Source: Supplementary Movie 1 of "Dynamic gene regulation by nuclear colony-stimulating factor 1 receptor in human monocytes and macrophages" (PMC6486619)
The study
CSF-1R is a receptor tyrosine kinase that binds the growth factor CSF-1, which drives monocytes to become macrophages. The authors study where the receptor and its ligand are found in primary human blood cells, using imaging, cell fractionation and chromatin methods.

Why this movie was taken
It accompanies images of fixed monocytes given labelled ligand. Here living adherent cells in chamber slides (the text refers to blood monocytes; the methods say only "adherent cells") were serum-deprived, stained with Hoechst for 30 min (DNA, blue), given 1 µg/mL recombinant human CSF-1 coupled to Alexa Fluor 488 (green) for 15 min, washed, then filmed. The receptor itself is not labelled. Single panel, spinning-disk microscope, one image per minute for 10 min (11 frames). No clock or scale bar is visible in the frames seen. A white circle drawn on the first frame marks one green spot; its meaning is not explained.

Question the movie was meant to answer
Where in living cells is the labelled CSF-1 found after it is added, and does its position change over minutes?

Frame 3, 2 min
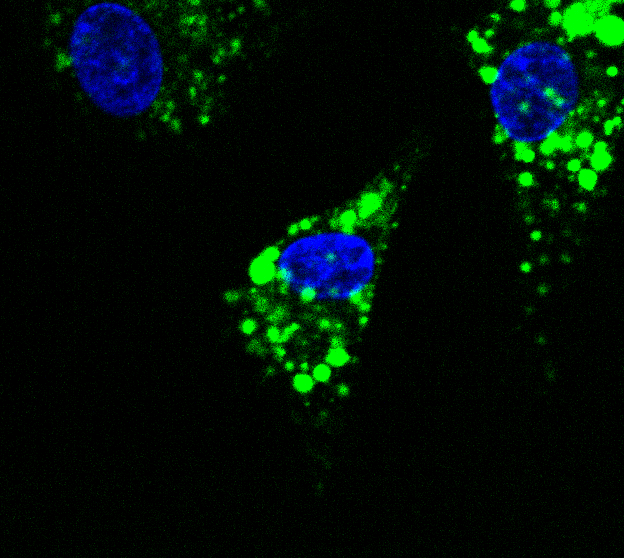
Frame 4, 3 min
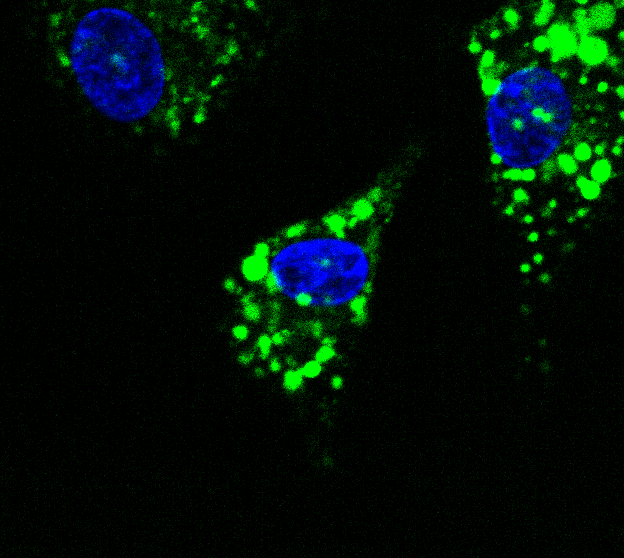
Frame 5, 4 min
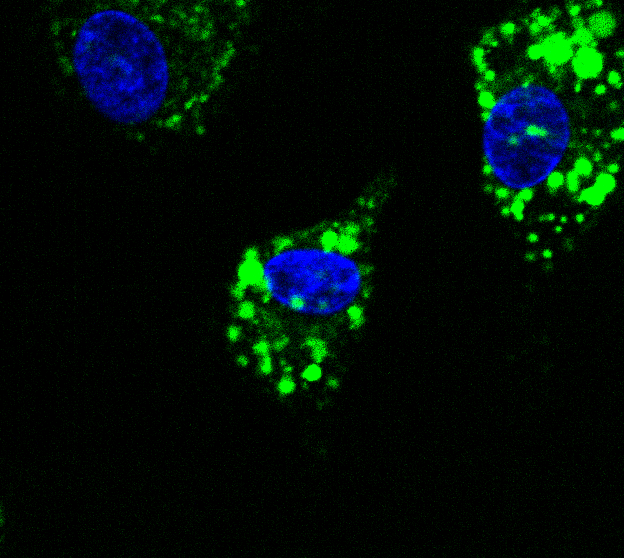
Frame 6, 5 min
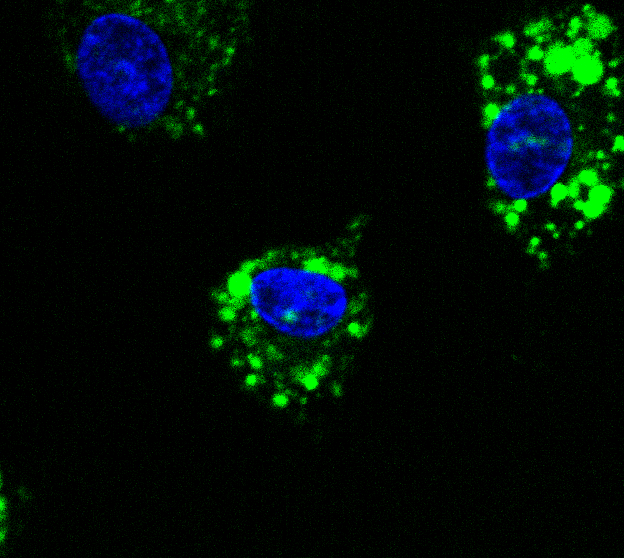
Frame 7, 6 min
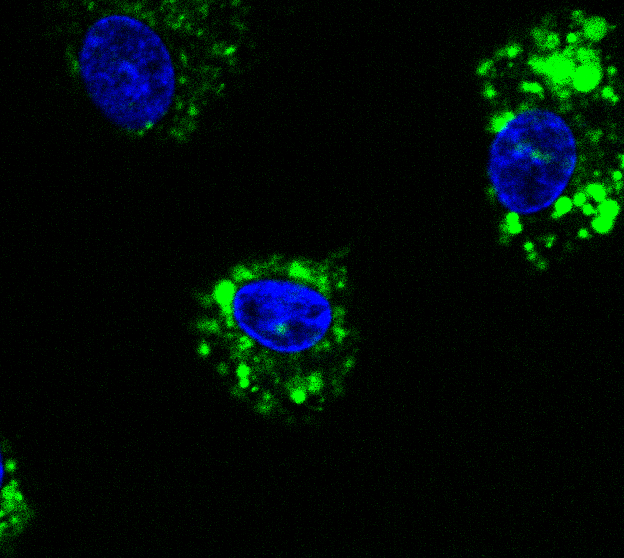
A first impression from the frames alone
Nuclear-overlapping CSF-1 changes from discrete spots to a thin tilted line while travelling with the chromatin. The frames show two to three bright spots at 2-4 min, an elongated patch at 4-5 min, then a fainter oblique line or two small patches from 6 to 10 min. Most of this signal keeps its place in the chromatin while the nucleus travels about its own length. Vesicles simply lying over the nucleus should slip more. A line that is fixed to the nucleus and fades as it lengthens suggests ligand spreading within a narrow nuclear groove or invagination, or ligand inside the nucleus redistributing along a chromatin-poor channel. From other work, endosomes can enter envelope invaginations and pass cargo inward; the link to this movie is inference. A tilting fold moving through the focal plane could give the same pattern.

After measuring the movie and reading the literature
Growth-factor spots ride one moving macrophage nucleus
In one of three macrophages filmed, two spots of swallowed growth factor stay in place on a moving nucleus while a third shifts, so the apparent stretching into a line is not real, and the dimming comes at least partly from changing focus.

First, the limits. This is one movie with one plane per minute and no envelope or endosome marker, so no test here can say whether a spot is inside, above or below a nucleus. The chromatin-fixed pair is seen in 1 of 3 nuclei.

These macrophages have swallowed fluorescent CSF-1. In the most heavily loaded cell, green spots overlap the nucleus and seem to turn into a tilted line. I aligned every frame to the Hoechst pattern, so that motion against the DNA could be measured.

Part of the description holds. A pair of spots 10-15 px apart stays within about 3 px in frames 5-9 while the nucleus moves some 50 px. In a persistence test from frame 5, 2 of 11 nuclear-overlapping peaks stay within 3 px for three further frames, and they are this pair; none of 18 cytoplasmic peaks do. The pair is not fixed earlier: from frame 3, none of 8 passes.

The rest does not hold. Three peaks spanning 36 px are present at frame 3, and the later span is 25-36 px, so nothing lengthens. The left member shifts 4-9 px per minute, then 13 px between frames 6 and 7 or is replaced by another vesicle. The line turns about 37 degrees against the DNA, across frames with little focal change, which meets the reader's own refuting condition as far as one plane can.

The dimming is at least partly focal. Hoechst texture changes between frames 4 and 6 in the right nucleus, and in the top-left nucleus it changes and returns. The pair's share of cell brightness halves between frames 5 and 6 and partly recovers by frame 11. Three results cut against a neat focal story: cytoplasmic peaks in the same cell also dim and rebound, the right nucleus barely regains its early texture, and the top-left nucleus regains its plane without its green patch.

My reading, inferred, is endosomes at the nuclear surface, some docked or lodged in a fold, others sliding. Fixed puncta inside the nucleus, as the authors suggest for puncta, are less likely but not excluded. The nearest opened paper, PMC4579783, already shows largely static endosomes on the nuclear envelope. What could be new is only CSF-1 as cargo on one moving macrophage nucleus.

The source paper cites the movie for nuclear CSF-1. Its orthogonal views show antibody-stained receptor, not ligand. The first two frames are one exposure, and the cells are three-day macrophages.

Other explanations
1. A groove or invagination holding the whole line (0.12). For: green sits on Hoechst-poor pixels in frame 4 (ratio 0.77, rank 0.013); Fig. 6f EM shows a cleft in one macrophage nucleus. Against: clearly so in 1 of 10 frames (0.85 in frame 3, not significant), ratio 1.04-1.20 in frames 6-11; the line turns about 37 deg. A groove holding only the pair fits the best explanation.
2. Tilted fold or row cut by the moving plane, so the left spot's shift is only apparent (0.12). For: focus moves. Against: the 13 px step falls where focus barely changes.
3. CSF-1 inside the nucleus: fixed puncta at chromatin, as the authors propose for puncta, or ligand redistributing along a channel (0.12). For: the pair is chromatin-fixed in frames 5-9, and a single plane cannot exclude it. Against: the left spot moves like a vesicle; the pair itself shifts in frames 3-5; no lengthening; diffuse nuclear green falls from 12-15 to 5.
4. Bleaching or display as sole cause of the fading (0.04). Against: partial rebound at frame 11 in both the pair and cytoplasmic peaks. Bleaching may add to it, since cell green falls about 30% and clipping hides some loss.

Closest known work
Nearest, PMC4579783 (opened): fluorescent-cargo endosomes docked on the nuclear envelope, largely static, at least threefold slower than cytoplasmic ones, losing signal over tens of minutes; EGFR co-localizes. Same: slow spots over the nucleus. Differs: different cargo and cells, proven with envelope markers and 3D.
PMC5362417 (opened): late endosomes within envelope invaginations, also seen live; differs by cargo, markers and 3D.
PMC8613289 (opened): EphA2 endosomes captured on the outer nuclear surface after HGF; differs by receptor and labelled molecule.
PMC7563309, PMC6721735, PMC10415338: abstracts only.
Left as new, if the surface reading is right: CSF-1 as cargo, in a human macrophage whose nucleus is moving, one pair in one cell. Searches on nuclear CSF-1/CSF-1R gave only the source paper as directly relevant.

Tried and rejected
Lengthening: not found. Whole line locked to chromatin: refuted for the left member. Hoechst-poor channel: significant only in frame 4, uncorrected. Bleaching as sole cause: brightness rebounds. Dimming specific to nuclear spots: not supported, cytoplasmic peaks dim too. Pair co-motion in the other two nuclei: not found. Common cytoplasmic drift to explain the left spot: mean slip only (-1.4, 0.2) px over 31 tracks.

